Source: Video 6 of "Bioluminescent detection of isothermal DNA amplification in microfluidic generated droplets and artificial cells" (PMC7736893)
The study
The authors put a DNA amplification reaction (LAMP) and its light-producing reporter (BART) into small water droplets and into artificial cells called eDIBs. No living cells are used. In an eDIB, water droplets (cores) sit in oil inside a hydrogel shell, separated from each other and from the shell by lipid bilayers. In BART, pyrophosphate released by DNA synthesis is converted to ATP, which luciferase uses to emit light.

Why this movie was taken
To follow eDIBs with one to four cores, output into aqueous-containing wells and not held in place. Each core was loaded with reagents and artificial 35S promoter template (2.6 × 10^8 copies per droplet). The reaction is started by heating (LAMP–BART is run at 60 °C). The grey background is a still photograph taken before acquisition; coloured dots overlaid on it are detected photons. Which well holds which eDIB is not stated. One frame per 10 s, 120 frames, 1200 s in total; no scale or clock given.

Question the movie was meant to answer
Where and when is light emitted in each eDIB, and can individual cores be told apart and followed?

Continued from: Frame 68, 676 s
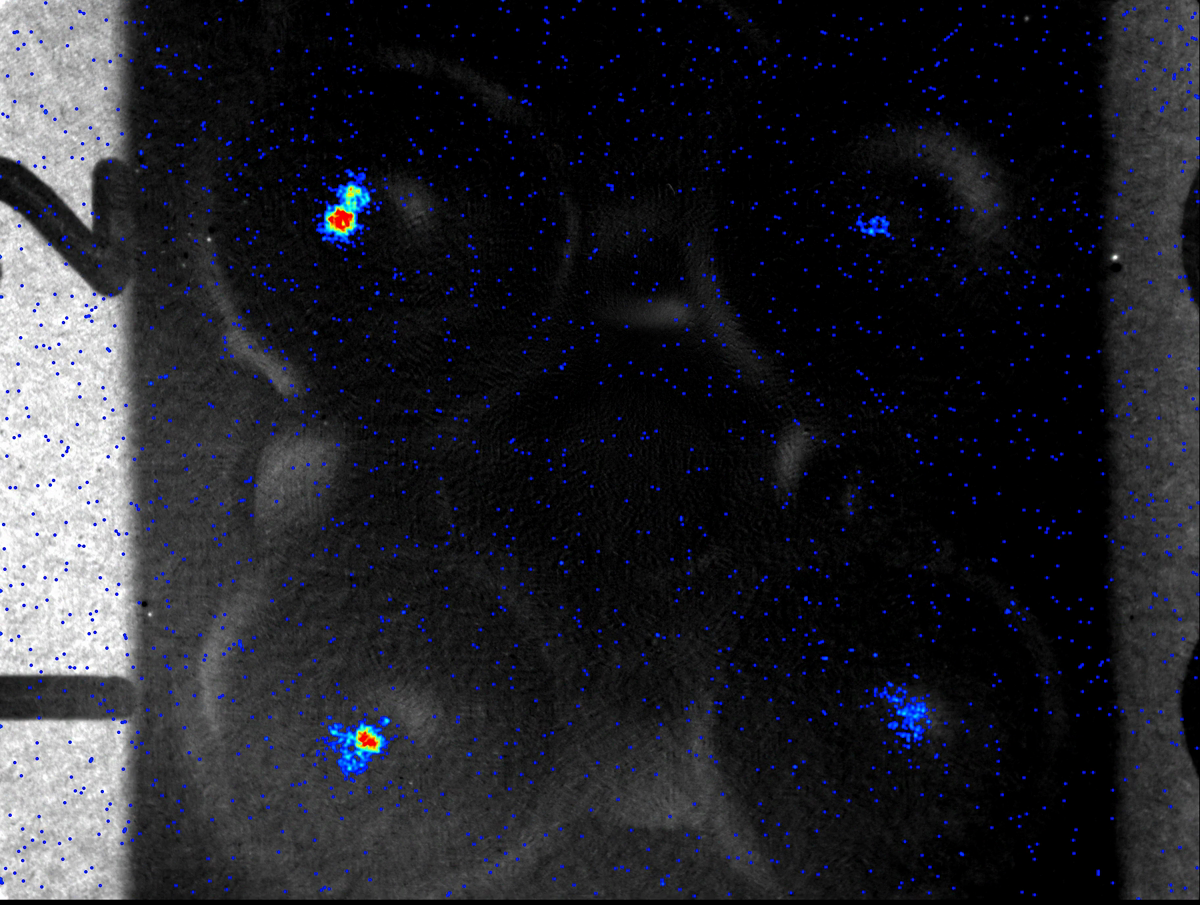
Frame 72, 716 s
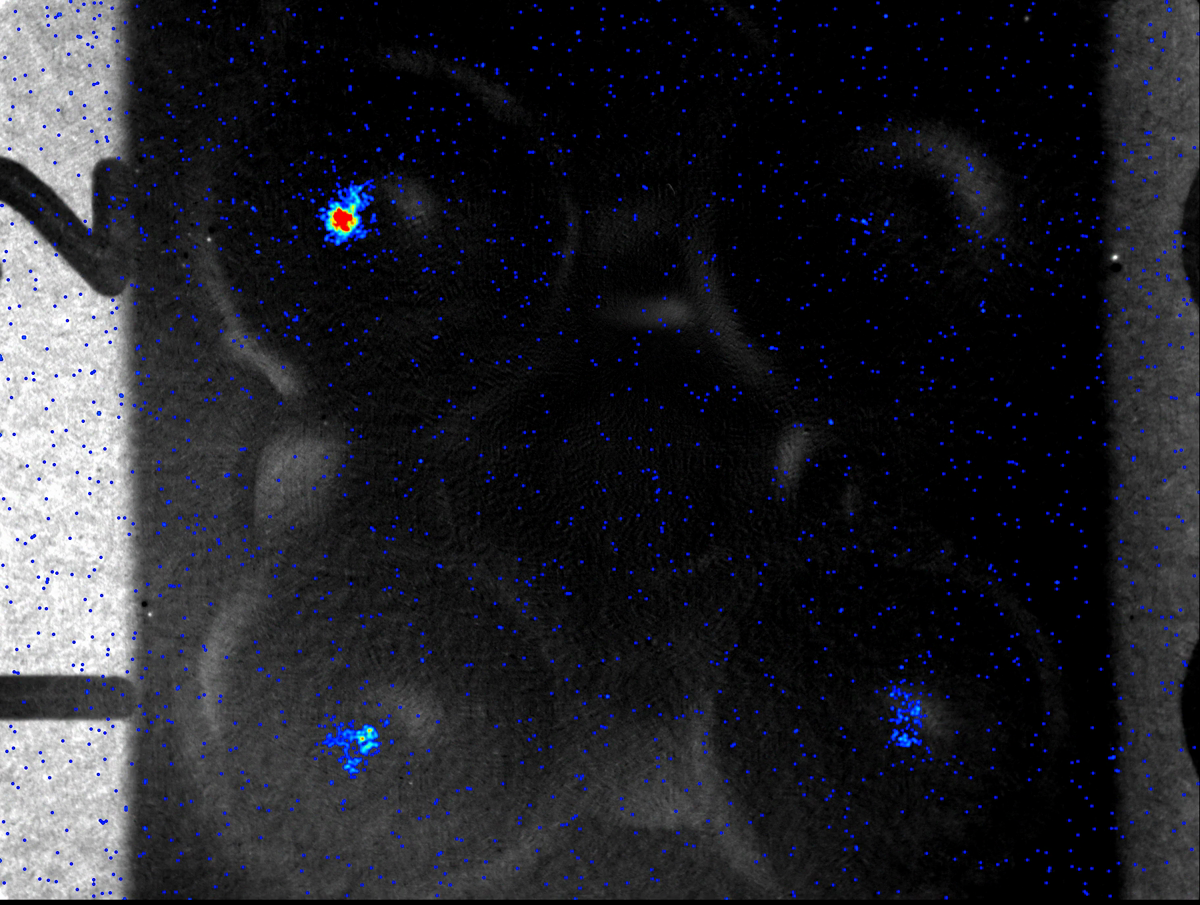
The lower-left eDIB's late core has now followed its two partners through the BART peak, completing the sequence in all three. Its output collapses between 676 and 696 s, then falls more slowly to a weak glow still somewhat above theirs. It falls about 100 s after the early pair, with a similar steep-then-slow course and no movement of the cluster. The same chemistry therefore probably ran its course in each core, shifted in time, with luciferase left on a small residual ATP supply.

In the upper-left eDIB, the upper core sinks toward the same weak level while the lower one stays intense, making it the only core still near its maximum. The lower-right eDIB retains a patchy afterglow, too sparse to assign to individual cores.

The upper-right eDIB's compact spot loses about two thirds of its light between 686 and 696 s and stays weak through 716 s. A rise over some 250 s followed by a lasting fall resembles a faint BART peak. The drop within one 10 s step is quicker than in the other cores, so a slight shift that hid the core may have sharpened it.

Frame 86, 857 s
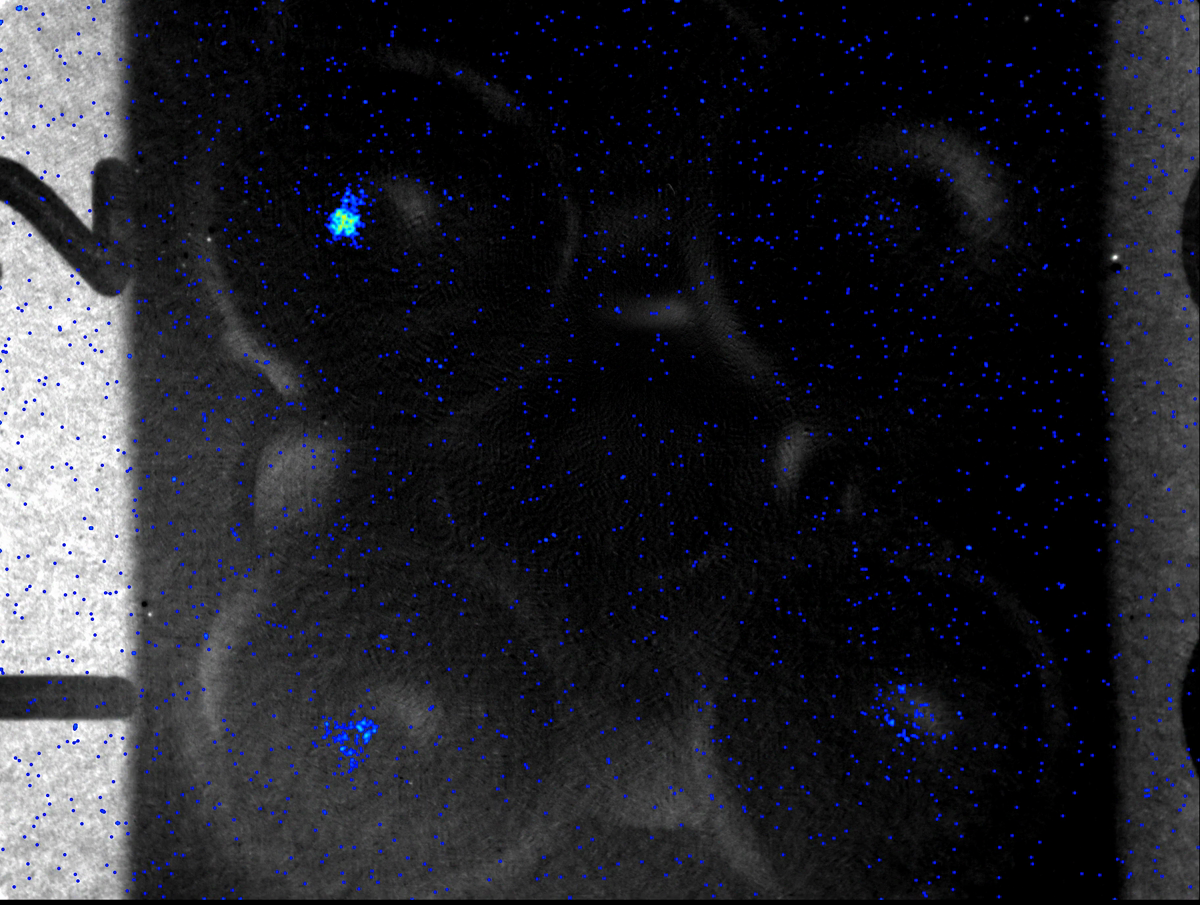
The upper-left eDIB's lower core, the last still near maximum, has now passed its BART peak. It stays intense through 807 s, weakens by 837 s and loses most of its output by 857 s, though it still outshines its partner. Saturation of the photon display may hide an earlier, gentler decline. Its steep fall comes roughly 180 s after the upper core's, a wider gap than the 100 s or so in the lower-left eDIB. The pair holds its place and orientation, so pyrophosphate inhibition of luciferase explains this better than movement. Equal template doses therefore did not synchronise the cores. Unequal volume is a weak explanation by itself, because BART peak time hardly changed with volume in bulk reactions (PMC2994769); unequal enzyme or template delivery, or local temperature, could be responsible.

The lower-left cores sink slowly into a shared weak glow and become hard to separate. From about 830 s the glow begins to edge toward the middle of the well. The lower-right afterglow keeps its upright outline until about 750 s and looks rounder by 787 s, so the capsule may have turned slightly, but too few photons remain to trace cores. The upper-right eDIB stays low after its fall, with no second rise.

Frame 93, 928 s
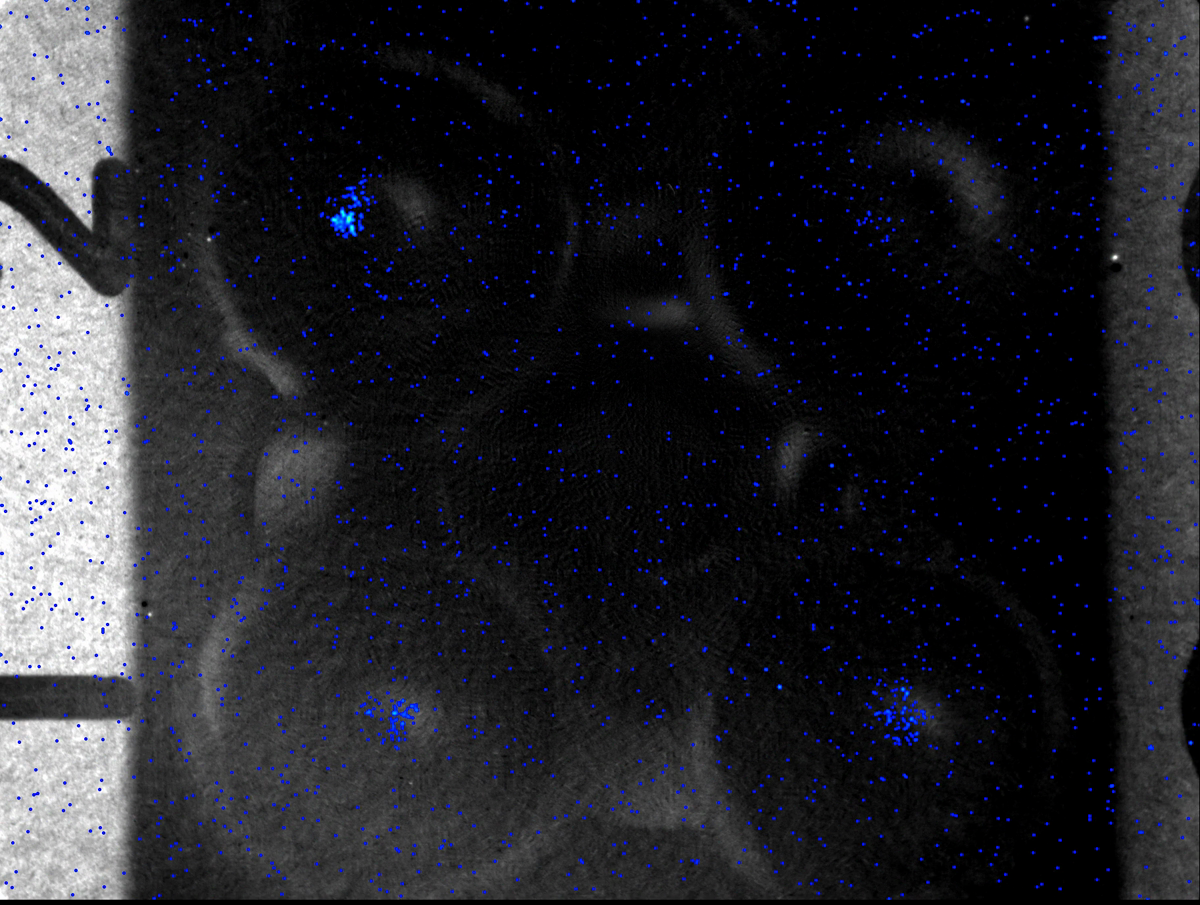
The lower-left eDIB has moved abruptly again, long after its reactions peaked. Its weak afterglow first creeps toward the middle of the well, covering about a third of its own width by 897 s, then by 918 s lies most of a cluster width farther on, where it remains at 928 s. No glow stays behind. Its output dips at the move and partly returns, without a surge, so the capsule, or its cores together within the oil, probably shifted; rupture would be expected to spread and dilute the luciferase reagents. The slow creep before the jump suggests the capsule was losing its resting place, but the cause is not visible. The move also breaks the positional record: the three cores, already too dim to separate, can no longer be matched to their earlier sites.

The upper-left eDIB's lower core keeps fading, now more gently than during its collapse, but still gives over twice its partner's weak glow. It thus enters the slow tail already seen in the earlier cores, consistent with luciferase running on a small residual ATP supply. The lower-right afterglow changes little, and the upper-right eDIB remains barely above background.

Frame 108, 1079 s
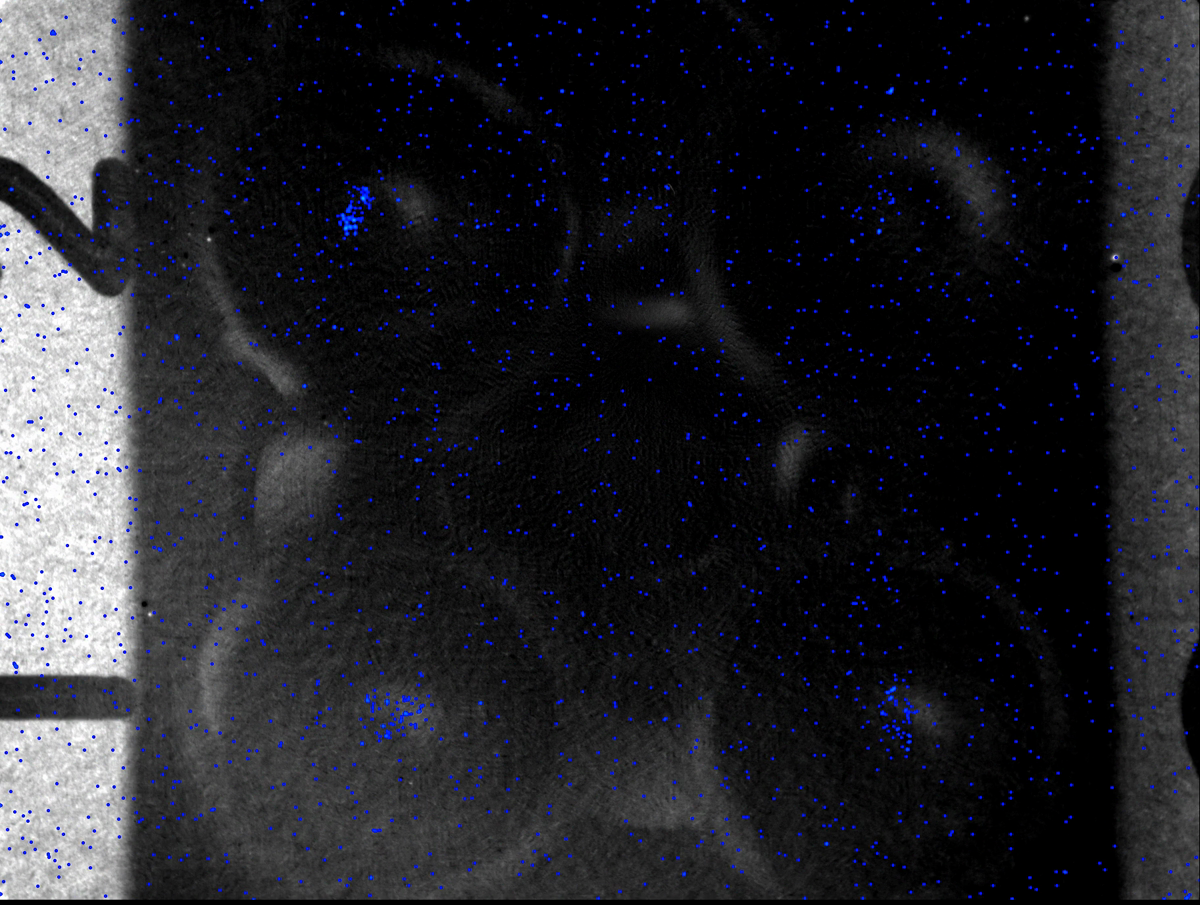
The last core to react has now joined the others in the slow tail of BART, so every core that gave a clear burst is down to weak residual light. In the upper-left eDIB, the lower core still outshines its partner until 978 s, then loses its bright centre by about 1008 s. By 1079 s the two cores are dim lobes whose difference in any one frame is within photon flicker. This near-convergence suggests the earlier contrast came mainly from reaction timing. The low level probably reflects luciferase limited by pyrophosphate and a small ATP supply, though enzyme loss at 60 °C could contribute.

The lower-left eDIB stays at its new site, and its glow neither spreads nor drops suddenly, which further supports displacement without rupture. The lower-right afterglow thins slightly, within large photon flicker. Neither lets individual cores be traced. The upper-right eDIB's few photons become scattered and hard to place after about 1000 s; its core may have shifted, but the light is too weak to tell, and its reaction shows no revival.

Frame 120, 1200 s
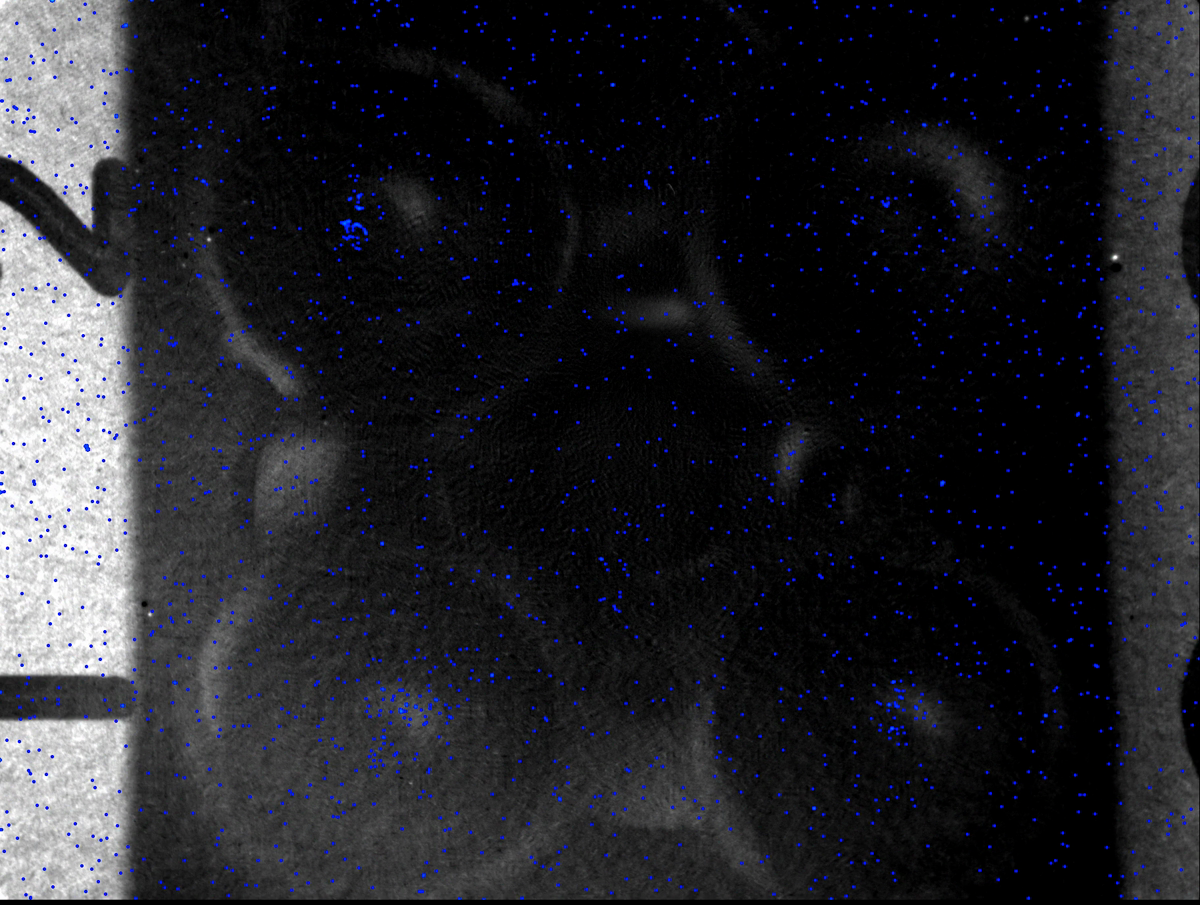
All the reactions are now running down the slow tail of BART. Luciferase output keeps thinning gradually in the upper-left eDIB, whose two cores no longer form clear lobes in single frames after about 1160 s and seem to have slipped and straightened slightly; the lower side at 1200 s is only marginally denser. The lower eDIBs hold position as diffuse, weak patches with little change. No eDIB surges or visibly bursts, so the shells have probably stayed intact, while residual ATP supply and perhaps enzyme activity run down.

The upper-right eDIB is now almost indistinguishable from detector background. Since its light had climbed slowly to a maximum near 655 to 686 s before falling, it probably amplified weakly or out of good view; failure to amplify is the less likely reading.

Cores could therefore be followed individually while bright and still: two in the upper-left eDIB and three in the lower-left, not all peaking together, as well as one faint spot in the upper-right. Movement limited this in the lower-right eDIB, and dim late light ends it everywhere.

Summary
Each eDIB holds separate water reactors (cores) in oil, divided by lipid bilayers. As polymerase copies the template in a core, it releases pyrophosphate, which is converted to ATP that luciferase uses to emit light. For about 200 s the cores gave only weak light, which decayed in the two right-hand eDIBs, while some capsules drifted; the upper-left pair of cores turned by 70 to 80° (81–111 s) and rocked before settling. Output then climbed in three eDIBs from about 200 s, and faintly in the upper-right one from about 400 s. The lower-right eDIB moved abruptly at 454 s and then faded, steeply after 534 s. The lower-left's two early cores fell from about 565 s and its late core after 676 s. The upper-left's upper core fell after 645 s and its lower core mostly by 857 s. The upper-right spot peaked near 655–686 s and dropped by 696 s. These falls probably reflect APS running out and pyrophosphate inhibiting luciferase, as in other BART work (PMC2994769). By 1200 s only weak residual light remained.

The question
The movie answers this partly. Light came from compact sites that separate into cores while they are bright and still. Two cores can be followed in the upper-left eDIB (about 111–1079 s) and three in the lower-left (about 303–716 s). The 464 and 676 s frames show it best: in both eDIBs, the initially leading cores have dimmed by 676 s while the laggards remain bright. The lower-right eDIB shows at least three cores at 464 s, but its movement breaks their identities; the faint patch beside them fades in step with them and is more likely scattered light than a fourth core. The upper-right eDIB gives one faint spot that rises about fivefold and falls. Counts of one, two, three and four would suit the design, but the movie does not prove them. Dim light ends tracking, as at 1200 s.

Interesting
First, cores sharing a shell fell about 100 s (lower-left) and 180 s (upper-left) apart despite equal template doses. I am confident of the delay but not its cause. Core volume alone is a weak candidate, since BART peak time hardly changed with volume in bulk reactions (PMC2994769); enzyme or template delivery and local temperature could set it. Measuring core diameters, loaded template and temperature across many eDIBs would test this.

Second, the apparent single-core eDIB did react, but with less than a third of a bright core's displayed light, and its peak fell between those of the two upper-left cores. A small core, poor optics or weak amplification could each explain this. Its one-step drop suggests that movement also contributed. Confidence is moderate that it amplified and low on the cause. Brightfield imaging during acquisition, with template-free eDIBs beside it, would separate these.

Third, the lower-left afterglow crept from about 830 s, jumped at about 918 s and ended as a diffuse patch without lobes. I favoured an intact capsule, but bilayer failure, core merging or leakage could also blur such weak light. Confidence is low. A different membrane-impermeant dye in each core, imaged with brightfield, would show merging or leakage.

